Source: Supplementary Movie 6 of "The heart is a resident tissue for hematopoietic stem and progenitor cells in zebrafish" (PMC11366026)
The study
The authors image hearts of living zebrafish embryos and larvae to ask whether blood stem and progenitor cells are associated with the endocardium (the inner lining of the heart), where such cells come from, and whether the adhesion receptor Integrin α4 (gene itga4) and its ligand Vcam1 (gene vcam1b) play a part.

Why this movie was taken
It belongs to a set of recordings of control, itga4 mutant and vcam1b mutant embryos, made to check heart function. The genotype here is unsure: the supplementary list gives itga4-/- for Movie 6, but that list seems shifted by one against the paper's numbering, so this may be the control. Single brightfield (transmitted light) view of the beating heart, 20x objective, greyscale, with no fluorescent marker. One panel with black side bars. 180 frames; frame interval, exact age and scale are not given, and no clock or scale bar is printed.

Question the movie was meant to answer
How does the heart of this embryo beat, and how does blood move through it from one contraction to the next?

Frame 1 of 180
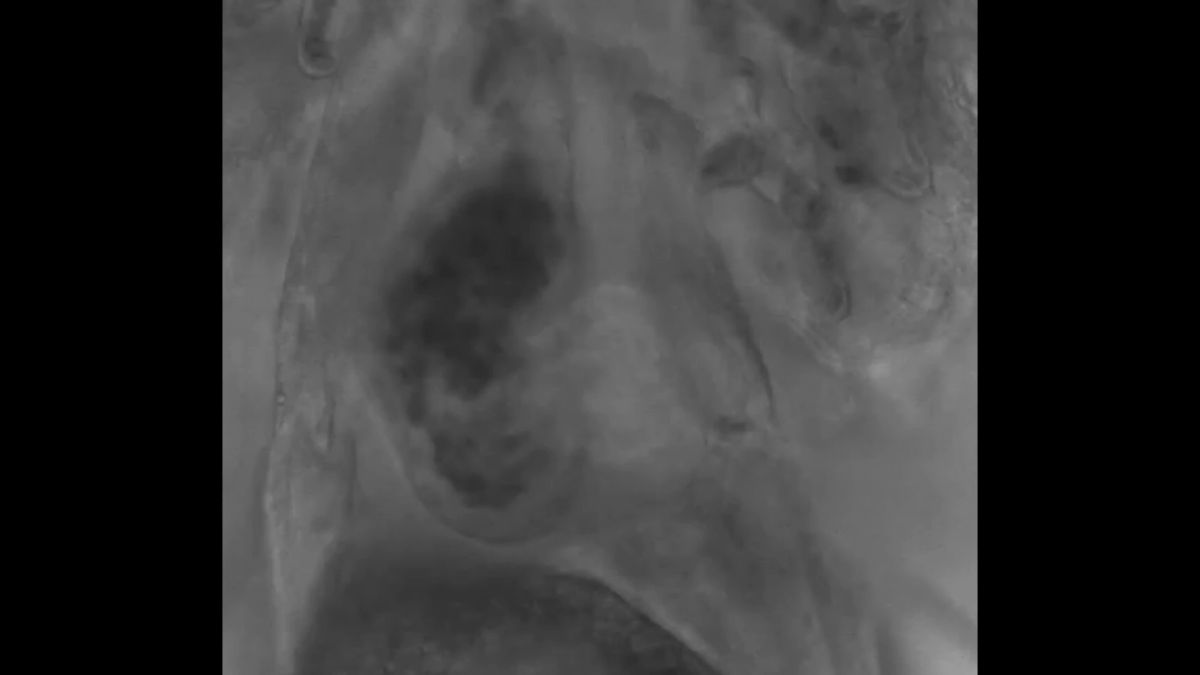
The zebrafish heart is a two-chambered pump in series. Venous blood gathers in the sinus venosus, enters the thin-walled atrium, passes the atrioventricular canal into the thicker-walled ventricle, and leaves through the outflow tract (bulbus arteriosus) toward the gill arches. Pacemaker cells at the venous end normally start each beat, and conduction slows at the canal so the atrium empties before the ventricle contracts. Endocardium lines both chambers; it is the surface to which the study asks whether blood stem and progenitor cells attach, perhaps through Integrin α4 and Vcam1. This recording tests pump function, since a failing heart would alter flow over that lining. It is probably the control: the two preceding supplementary files (Movies 4 and 5) hold what the list gives under one number lower, and the same shift makes Movie 6 the control embryo.

At this instant the heart holds a large volume of blood: haemoglobin-rich red cells absorb the light, making a dense pool that continues into a patchier one beside the yolk. A thick rim curves around the patchy pool and continues along the outer flank beside the dense one, so both probably lie in one chamber, the ventricle. The paler, rounded region beside it is then probably the atrium, almost empty of red cells, and the ventricle would be near full. The patchiness could mean incomplete mixing, or blood lying between ingrowing muscle ridges (trabeculae). A single frame cannot prove the phase of the beat or the direction of flow.

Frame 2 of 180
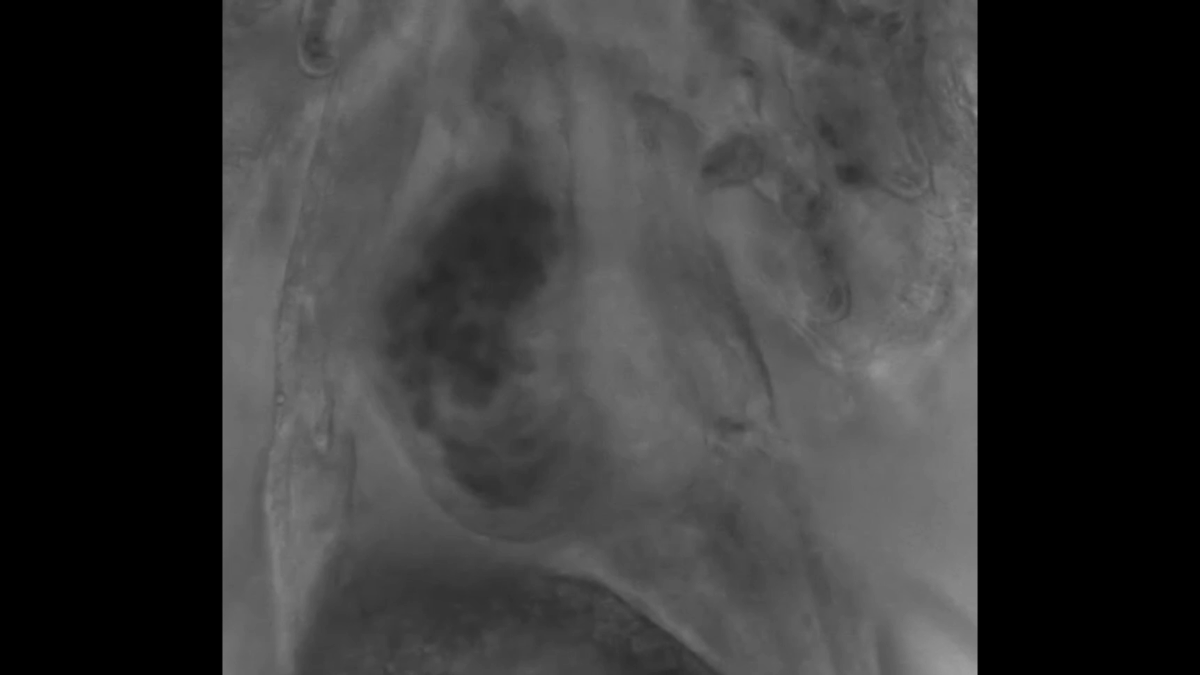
The heart is partway through a small wall movement, and the blood inside shifts with it without any clear emptying. The muscle wall around the lower pool moves slightly inward on its outer flank, while the red cells there spread toward the opposite side and lose some of their clumped pattern. The dense pool keeps nearly the same extent, so there is no sign yet of a full ejection.

The two pools stay broadly connected and move together inside the same wall, which supports reading them as one chamber, the ventricle. The pale region beside them loses its rounded outline as a greyer zone widens between it and the blood. This may be the atrium changing shape as it begins to relax, red cells lying out of focus between the two chambers, or simply the beating wall moving across the pericardial space.

The change fits early contraction, but late filling or a tug from the atrium could produce it too. Flow direction and beat phase need the following frames.

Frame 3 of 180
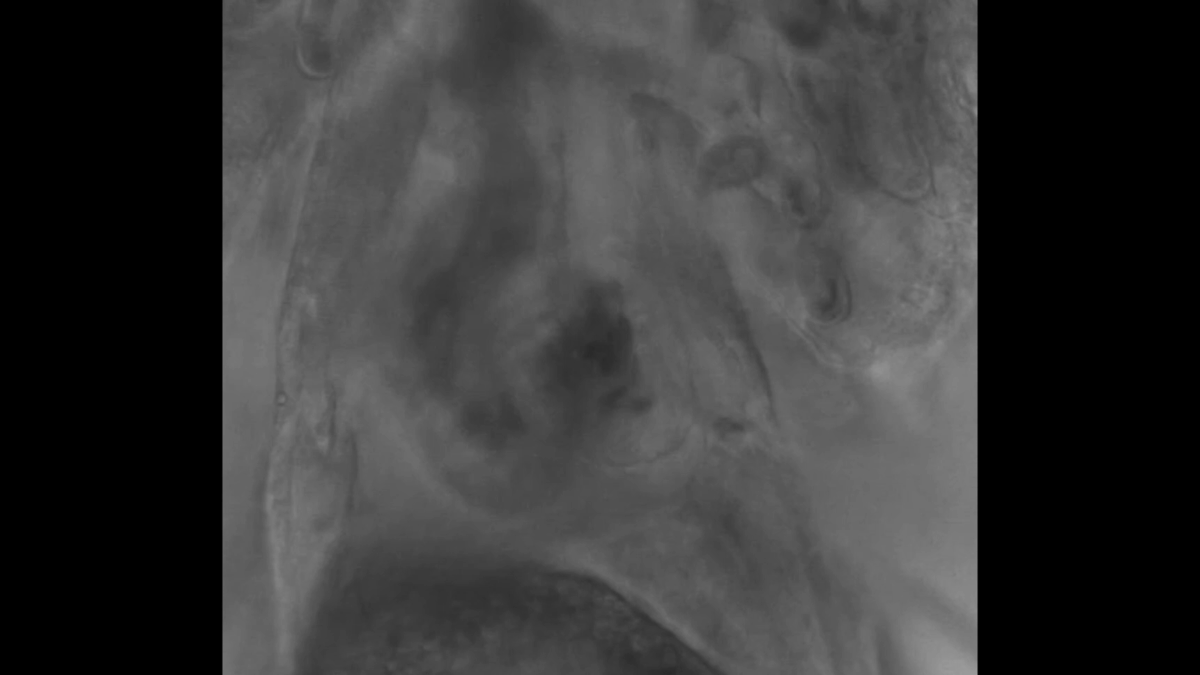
The ventricle has contracted and ejected much of its blood, while the neighbouring chamber, probably the atrium, now holds red cells. The large pool of the last frame has shrunk to a fainter band along the outer flank and a small patch near the yolk-facing end, and the outer wall has drawn inward. At the same time, a dense column of red cells appears at the head end, where the bulbus arteriosus should lead toward the gill arches. Loss in one place and gain in the other fit forward ejection.

Both pools pale together, as expected if they are one ventricle, and the pale neighbour is then the relaxed or emptied atrium. In a healthy heart the atrium refills from the sinus venosus during ventricular contraction, and that would explain its new dense clump. Leakage back through the atrioventricular canal could look similar, since the inflow itself was not captured. The remaining ventricular red cells may be residual volume, perhaps held between trabeculae.

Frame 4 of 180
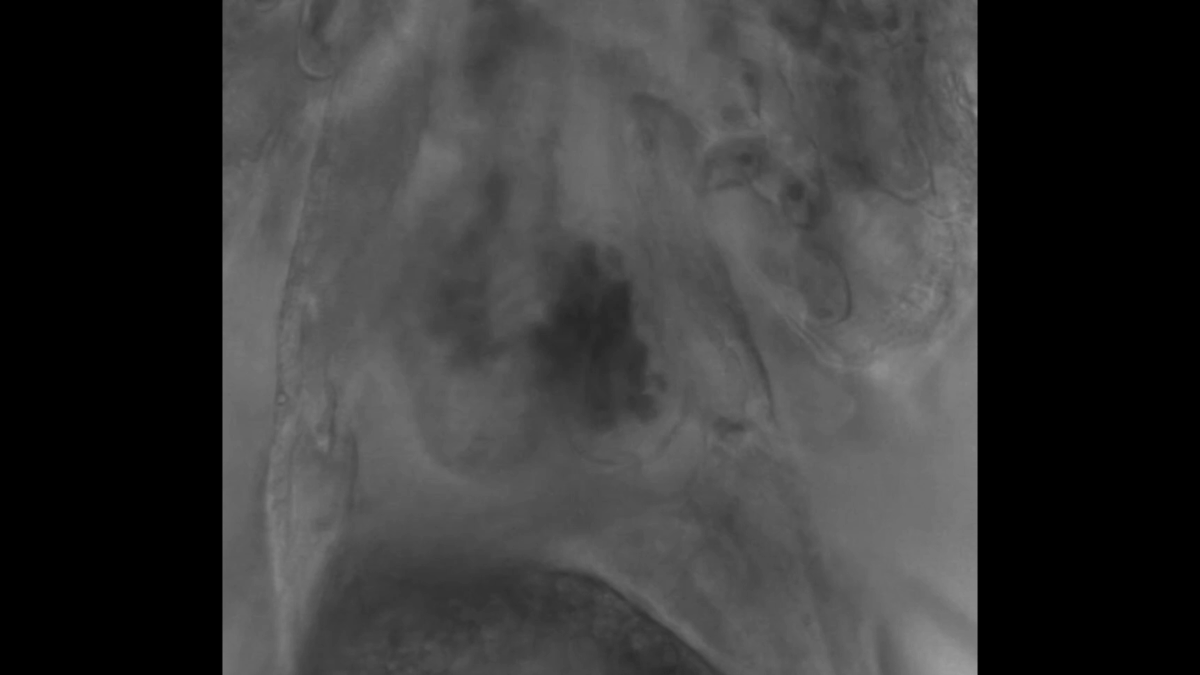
The ventricle is now near the end of its contraction while the atrium keeps filling, so the two chambers are working in opposite phases, as a serial pump should. The ventricular wall has drawn further inward and away from the yolk, the patch of red cells at its yolk-facing end is gone, and only a small central cluster remains, with a narrow strand leading toward the outflow tract. The outflow column has thinned, probably because the ejected blood has moved on toward the gill arches and ejection is tailing off.

The atrial blood pool has grown larger and denser, reaching further headward and yolkward, with a lumpy edge of packed red cells against the distending wall. Inflow from the sinus venosus is the likely main source, perhaps helped by the shrinking ventricle freeing pericardial space. A faint bridge of red cells still joins the two pools, so overlap or some backflow through the atrioventricular canal cannot be excluded.

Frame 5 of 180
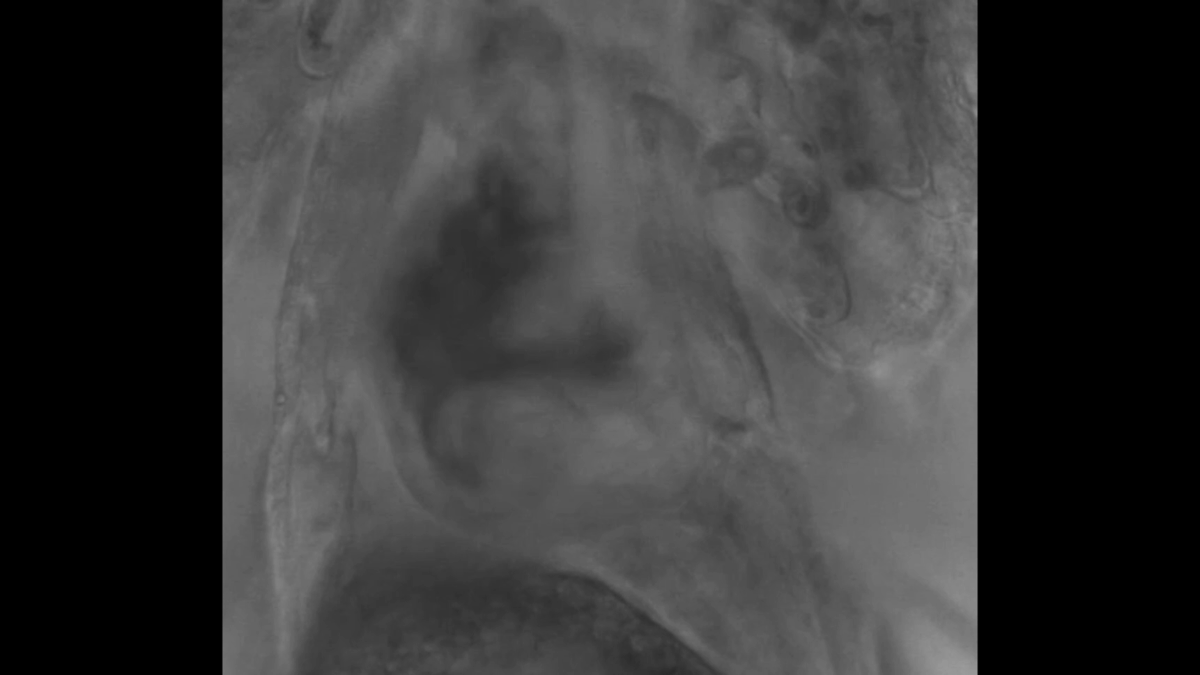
The atrium has now contracted and driven most of its blood into the relaxing ventricle, completing the handover that the opposite phases of the last note predicted. The large atrial pool has collapsed to a small clump, and a narrow, dense strand of red cells runs from it into the ventricle, most likely marking the atrioventricular canal. The ventricular pool has grown broad and dense, and its outer wall has swung back outward and toward the yolk.

The emptying of one chamber as the other fills within a single interval supports forward flow and argues that the faint bridge in frame 4 was this canal region rather than clear backflow. A tail of red cells follows the outer wall toward the yolk, around a paler area, so incoming blood is probably spreading along the outer curvature first. A paler gap separates the ventricular pool from blood at the head end, consistent with little outflow during filling, though valve closure is not resolved.

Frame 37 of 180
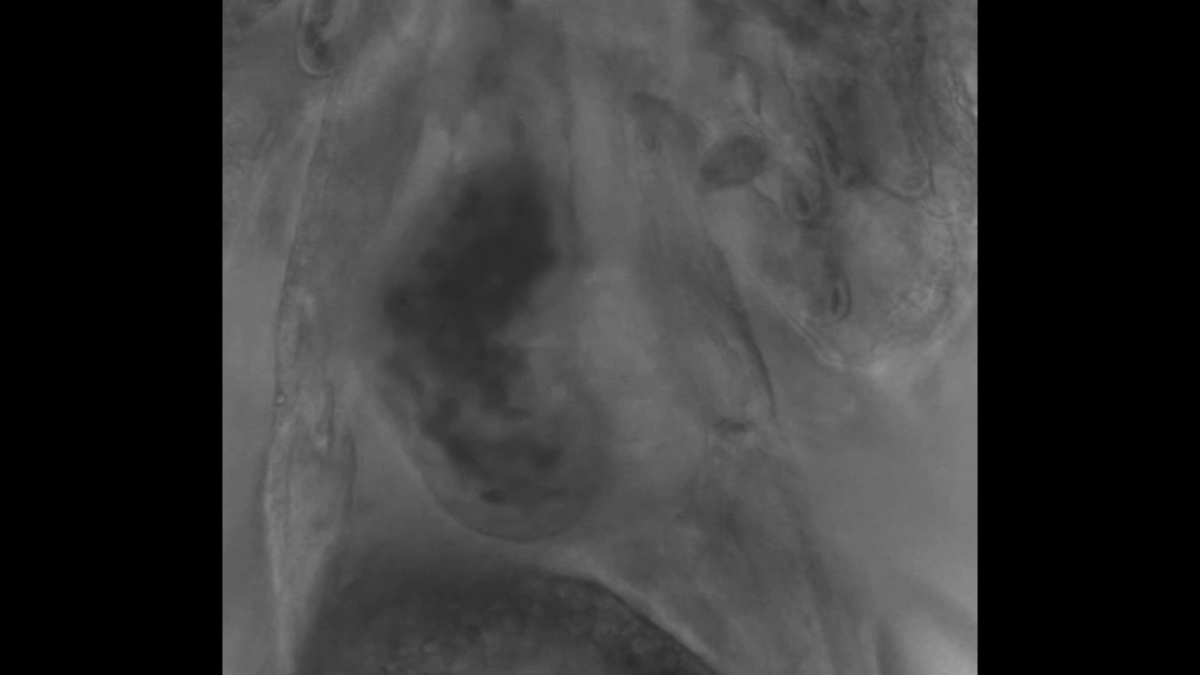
The heart is still running the same two-stage pump many beats later, and this frame catches the ventricle near the end of filling, a step beyond the handover seen in frame 5. The atrium has lost nearly all its red cells and the strand through the atrioventricular canal is gone, while the ventricle holds a broad, dense pool inside a smoothly rounded wall. The same order of atrial filling, transfer and ventricular ejection recurs about every four to five frames, so conduction from atrium to ventricle appears to remain coordinated, with no sign of arrest or progressive pooling.

Red cells now occupy the yolk-facing end that was pale in frame 5, supporting spread along the outer curvature first. They lie there in separate clumps, probably because incoming blood mixes incompletely with cell-poor plasma or passes between trabeculae. Such steady function does not reveal the genotype, and small valve leaks could still go unseen.

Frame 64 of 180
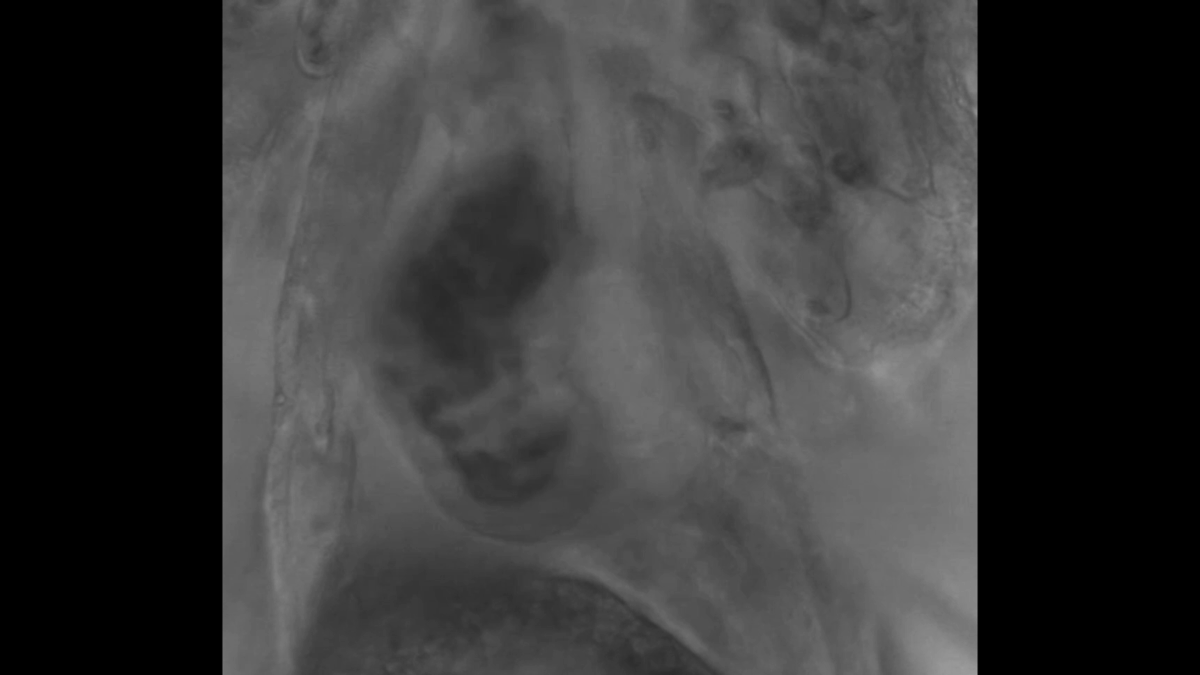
The heart has kept its steady rhythm. The ventricle is again near the end of filling, holding a pool of red cells about as large as in frame 37, inside a wall that reaches the same limits toward the yolk and outer flank. In the beat leading here, the ventricle ejected headward while the atrium filled, then the atrium emptied through the canal. The two chambers therefore remain coupled, with no visible dilation or build-up of unpumped blood.

What differs is the blood pattern. Red cells now run down the outer wall and curl around the yolk-facing end, enclosing a paler, cell-poor zone where frame 37 had scattered clumps. Incoming blood probably turns at the ventricular tip and mixes unevenly with plasma. Because the gaps are not in the same places, fixed trabeculae alone are a less likely cause, although a slightly different beat phase could contribute. Genotype and small valve leaks remain unresolved.

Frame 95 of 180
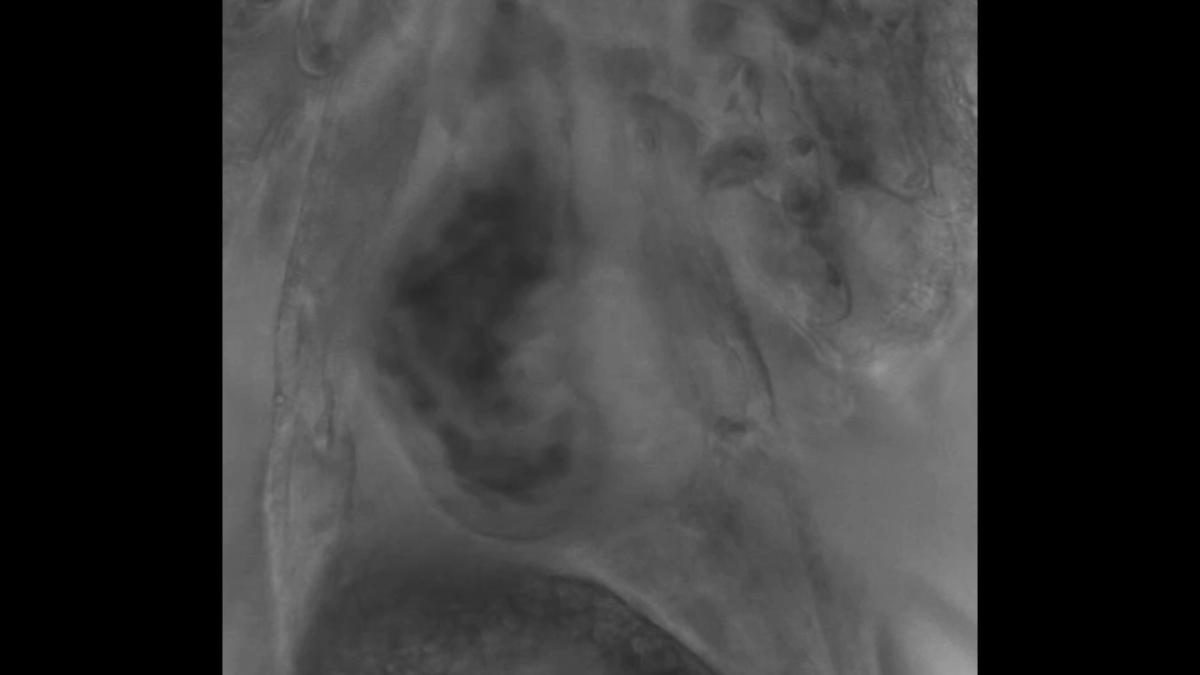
The heart is still pumping in the same steady sequence, and the ventricle is again near the end of filling, with its wall reaching the same limits toward the yolk and outer flank as in frame 64. In the beat leading here, red cells gathered in the atrium over about three frames while the ventricle ejected headward and became pale. The atrium then delivered its load across the canal in only one or two. Slow collection followed by rapid transfer fits passive venous return and then active atrial contraction. The ventricle shows no sustained dilation or growing residual pool.

Red cells again line the outer wall and curl around the yolk-facing end, leaving a cell-poor zone inside. Its return suggests that inflow follows a repeatable curved path, probably set by the canal's angle and the chamber's shape. This softens my frame 64 argument against trabeculae: fixed ridges could help guide the stream, while changing clumps reflect uneven mixing. Genotype and small valve leaks remain unresolved.

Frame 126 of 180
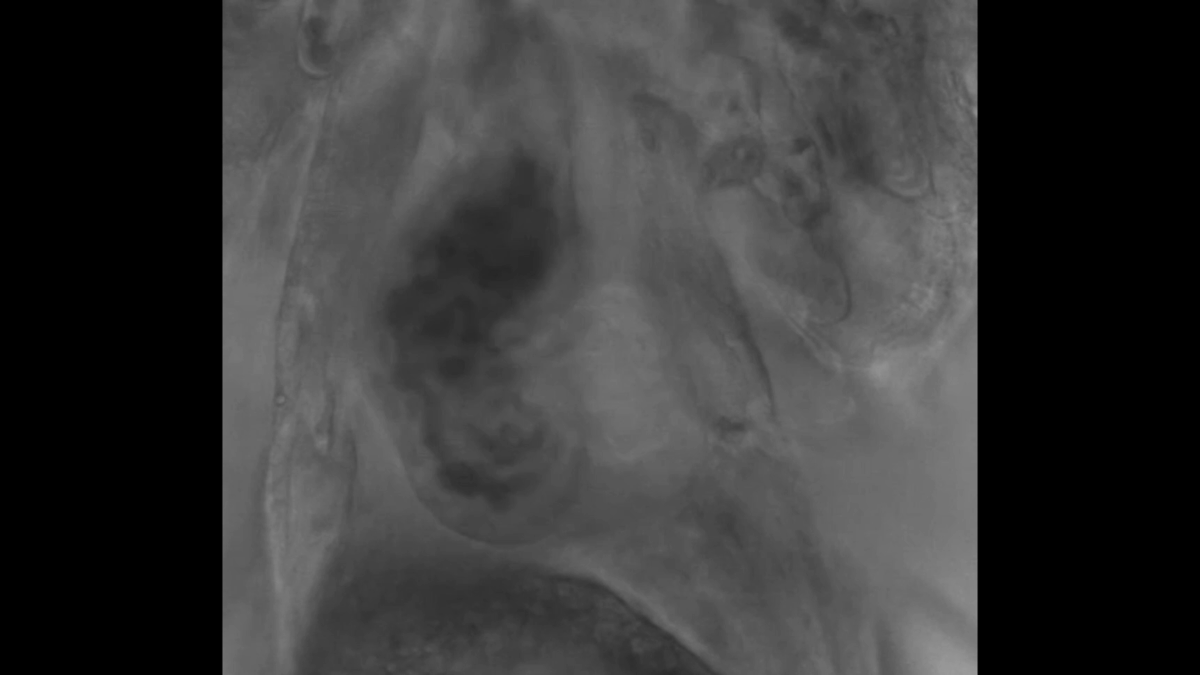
The heart has kept the same coupled rhythm, and the ventricle is again full, with its outer wall a few per cent of the chamber's width further out than in frame 95. This matches its position in frame 1, so it most likely reflects a slightly earlier moment, before the wall turns inward, and not dilation. In the beat leading here, the atrium sent a streak of red cells across the canal and the ventricle then ejected headward, with its yolk-facing end among the last regions to clear. As ejection began, two small clusters of red cells sat on the line of that streak, so they may be stragglers from the transfer or slight backflow rather than fresh venous blood. A diffuse pool also spread between the ventricular tip and the atrial side. The atrium then packed densely before emptying again between one frame and the next, leaving faint folds that are probably its slackened wall.

The canal streak and outflow column are smeared while the atrial pool is crisp, so transfer and ejection are probably fast and atrial filling slower. Red cells still line the outer curvature, but now also coil inside the yolk-facing end. This supports inflow turning back at the ventricular tip, perhaps as a weak swirl, with trabeculae possibly shaping it. A few clusters remain in the ventricle after ejection, so it empties incompletely. Genotype and small leaks remain unresolved.

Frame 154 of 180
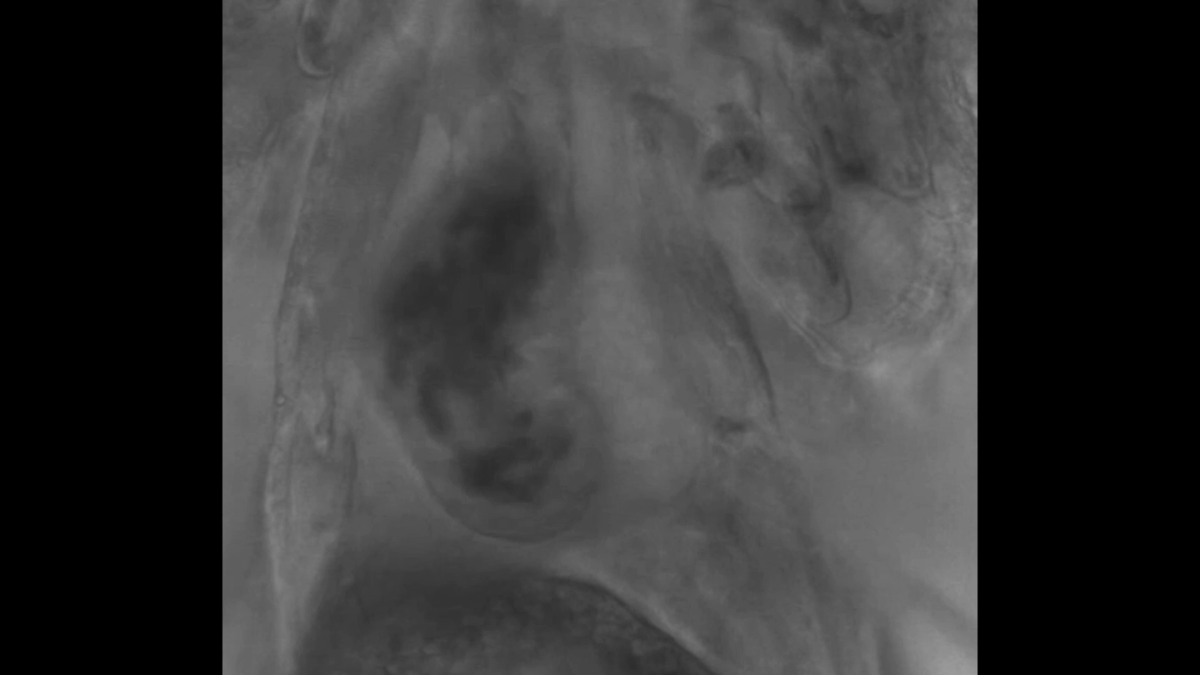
The heart keeps its coupled rhythm, and the ventricle is again near the end of filling, with its wall at almost the same limits as in frame 126 and no sign of dilation or lost coordination. In the beat leading here, the ventricle drove a dense stream headward and became pale within about one frame, leaving a few residual clusters. The atrium packed with red cells meanwhile, then sent them through the canal as a narrow streak.

The atrium's first blood appeared early in ejection as a diffuse pool linking the ventricle's yolk-facing end to the atrial side. This may be venous inflow passing out of focus behind the ventricle, simple chamber overlap, or slight backflow through the canal. Small separate clumps showed at the atrium's yolkward, outer corner only afterwards, while it was already packing. They could lie near the sinus venosus or be cells pushed against the far wall, so they do not establish where venous blood enters.

Red cells again line the outer curvature and gather at the ventricular tip around a cell-poor zone, now in a compact cluster rather than a coil. The inflow route is therefore repeatable, while mixing varies from beat to beat. Genotype remains unresolved.

